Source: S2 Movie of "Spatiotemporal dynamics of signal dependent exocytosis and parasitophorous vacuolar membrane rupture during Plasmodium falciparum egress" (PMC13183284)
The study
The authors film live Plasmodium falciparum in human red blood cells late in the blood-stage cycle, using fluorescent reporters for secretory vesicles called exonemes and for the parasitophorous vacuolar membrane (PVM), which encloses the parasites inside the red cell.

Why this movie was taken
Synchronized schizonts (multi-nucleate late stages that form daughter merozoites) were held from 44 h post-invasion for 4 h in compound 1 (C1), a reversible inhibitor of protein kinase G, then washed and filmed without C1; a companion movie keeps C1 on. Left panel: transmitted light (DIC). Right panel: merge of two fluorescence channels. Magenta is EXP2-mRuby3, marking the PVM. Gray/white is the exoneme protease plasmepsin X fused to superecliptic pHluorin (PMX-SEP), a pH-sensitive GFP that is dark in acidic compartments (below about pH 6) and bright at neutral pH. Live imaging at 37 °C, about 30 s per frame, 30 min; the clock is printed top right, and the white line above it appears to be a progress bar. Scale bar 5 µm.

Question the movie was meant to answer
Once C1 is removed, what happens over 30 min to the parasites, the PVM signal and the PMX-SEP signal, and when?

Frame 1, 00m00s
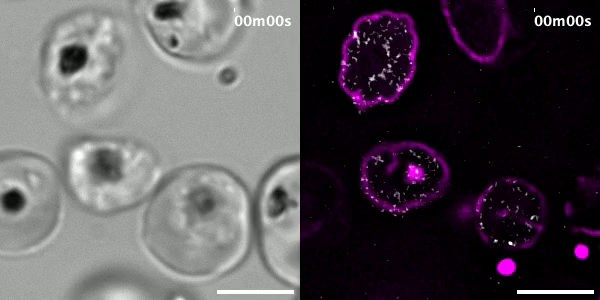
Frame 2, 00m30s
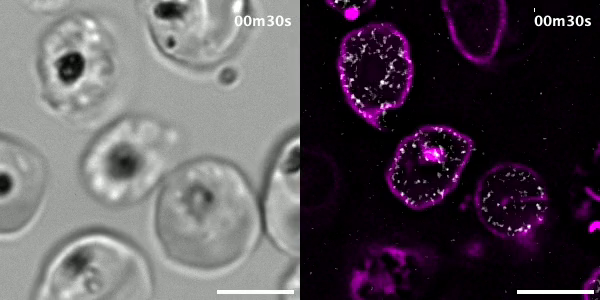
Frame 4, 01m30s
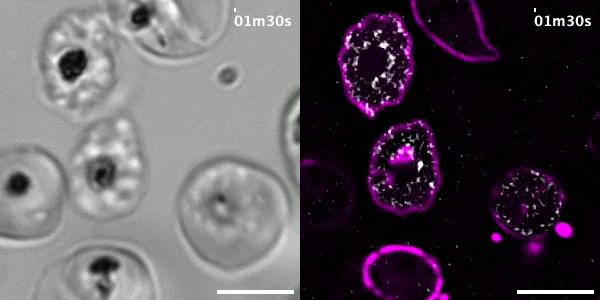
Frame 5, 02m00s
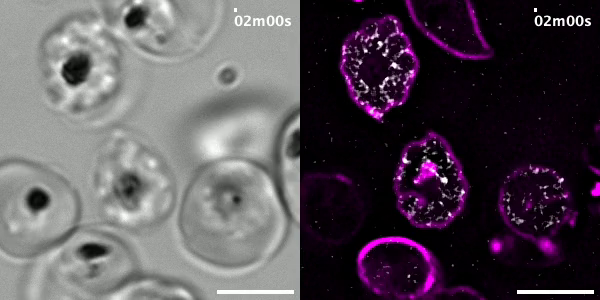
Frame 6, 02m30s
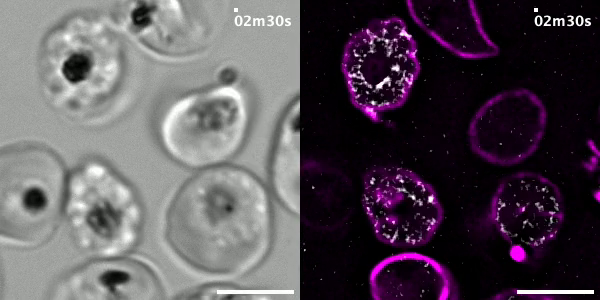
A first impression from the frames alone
Exonemes are neutral for minutes to more than 25 min before the PVM opens, with a very variable lag. Seen: abundant puncta at 0m00s-0m30s, yet PVM opening at about 10, 12.5 and 27-28.5 min in the uppermost, middle and lower schizonts. Established: SUB1 released from exonemes drives PVM breakdown. Inference: if puncta report discharge, bulk discharge does not set the time of PVM opening; a threshold of active SUB1, a second signal or maturity could. Alternatively, puncta are exonemes neutralised but not yet fused, which would be an unrecognised priming step.

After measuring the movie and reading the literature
Egress vesicles light up long before vacuole opens
In three malaria parasite clusters released from a signalling block, the exit-enzyme reporter was already bright about 5, 9.5 and 27 minutes before the surrounding vacuole broke, which the source paper already reports and explains by a dose threshold or a second signal.

Malaria parasites leave the red cell after vesicles called exonemes release proteases into the vacuole. Here the exoneme protease PMX carries a tag that shines only at neutral pH, and EXP2 marks the vacuolar membrane (PVM). The first reader saw puncta from the outset and PVM opening at 10, 12.5 and 27-28.5 min, and inferred that discharge does not time opening, or that puncta are neutral but unfused vesicles.

What cannot be settled comes first. The movie has no test of whether bright PMX lies in the vacuole or inside unfused vesicles, no SUB1 activity sensor, and no calcium or SUB1 block after puncta appear. Cause is untested.

The order of events is real. Puncta preceded the PVM gap in 3 of 3 watchable reporter-positive cells here and 2 of 2 in S3. Two of the reader's three times are wrong: the uppermost PVM gapes at 5m00s and the middle one at about 9m30s (by eye), and the reader's times are merozoite release. The lower PVM opens at 27m00s-27m30s. Lags of at least 5, 9.5 and 27 min still vary, but discharge began before filming and unequal maturity could explain the spread.

Some measurements cut the other way. The signal is not flat: it ramps in the two early-opening cells, which peak at 232 and 231 units against 88 in the late one, so amount could matter. A fourth cell shows a folded or gapped PVM with almost no reporter; it may be an indented cell, but I could not prove that. Inhibitor-held cells are dimmer but not empty, and puncta density did not separate the two movies.

The paper already reports this. It states that exocytosis precedes PVM rupture in this experiment, dates onset about 3 h before natural egress, shows signal throughout, repeats the inhibitor effect with ML10, and offers both a threshold and a second signal. Reviewer 2 proposed neutralisation without secretion; the authors disagreed. Wide spread of egress in synchronised schizonts was reported in 2013.

I favour ongoing discharge with a later cell-specific trigger or threshold (about 70%, partly inferred); unfused vesicles remain possible (about 15%). A one-frame loss of reporter as the PVM opens is reasonably clean in only 1 of 5 openings. The finding is ordinary and published.

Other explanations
1. Neutralised but unfused vesicles (the reader's priming step), about 15%. For: puncta stay discrete for minutes; no accessibility assay exists; reviewer 2 raised it. Against: the authors argue that acidification is PKG-insensitive; in 1 cell (uppermost) 58% of SEP disappeared as the PVM opened while EXP2 fell 13%, which is easier if cargo was outside the merozoites. Not excluded.

2. Signal left from before or during C1 as the main source, about 10%. For: the authors concede it for some C1 cells, +C1 CTCF reaches about 760 in Fig 2D, faint puncta in S1, all lags start with puncta present. Against: signal rises after washout and S1 is dimmer. It probably contributes to time 0.

3. Undocumented wash-to-first-frame delay: likely contributes; no stated delay in passages read. Cannot create the order of events.

4. Focus or display artefact, under 5% for the order of events; likely for the dim first frame and for some of the rise.

5. Burst just before opening (the reader's refuting condition): partly met as a ramp in 2 of 3 cells here (the middle cell peaks at 7m00s, 2.5 min before opening) and in S3 row 2 (net 148->237); not in the lower cell or S3 row 0 (150->144). In S3 row 2 EXP2 rises too (133->196), so focus is possible. S5 Fig shows no common pattern.

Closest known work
Nearest: PMC13183284 (opened; the source). Same observation, both explanations, and the unfused alternative in its reviews. Left as new: only the three corrected per-cell lags and the tentative step loss below.

PMC3649973 (opened, passages): C1 washout gives 85 +/- 6% egress within 30 min, with bulk SERA5 and MSP1 processing in that time; highly synchronised schizonts egress over 3-4 h. Same PKG dependence and spread; bulk assays, no exoneme reporter.

PMC11731718 (opened, passages): rounding-up is the calcium-reliant step that egress inducers trigger; PP1 controls it. No exoneme reporter.

PMC10325081 (opened, passages): C2 washout discharges exoneme and microneme proteins within 20 min; SUB1 needed for PVM rupture.

PMC3564835 (opened, passages): egress as a multistep programme over tens of minutes, calcium.

PMC9352755, PMC10128010: search openings only.

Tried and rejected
Connected-component tracking failed when cells touched or the PVM opened; replaced by a disk tracker, itself off-centre on the lower cell, so those values were replaced by a circle fit checked by overlay. The gap-angle metric worked only on the uppermost cell. S1 and S2 intensities do not share a display scale; puncta density did not separate them. S6 was not quantified. The fourth, SEP-dark cell was tested as a counter-example and left unresolved. Side note, not claimed: the lower PVM fits a circle for about 27 min, against a rounding-to-rupture maximum of about 300 s in Fig 3B; a single plane at this resolution cannot exclude an irregular vacuole.

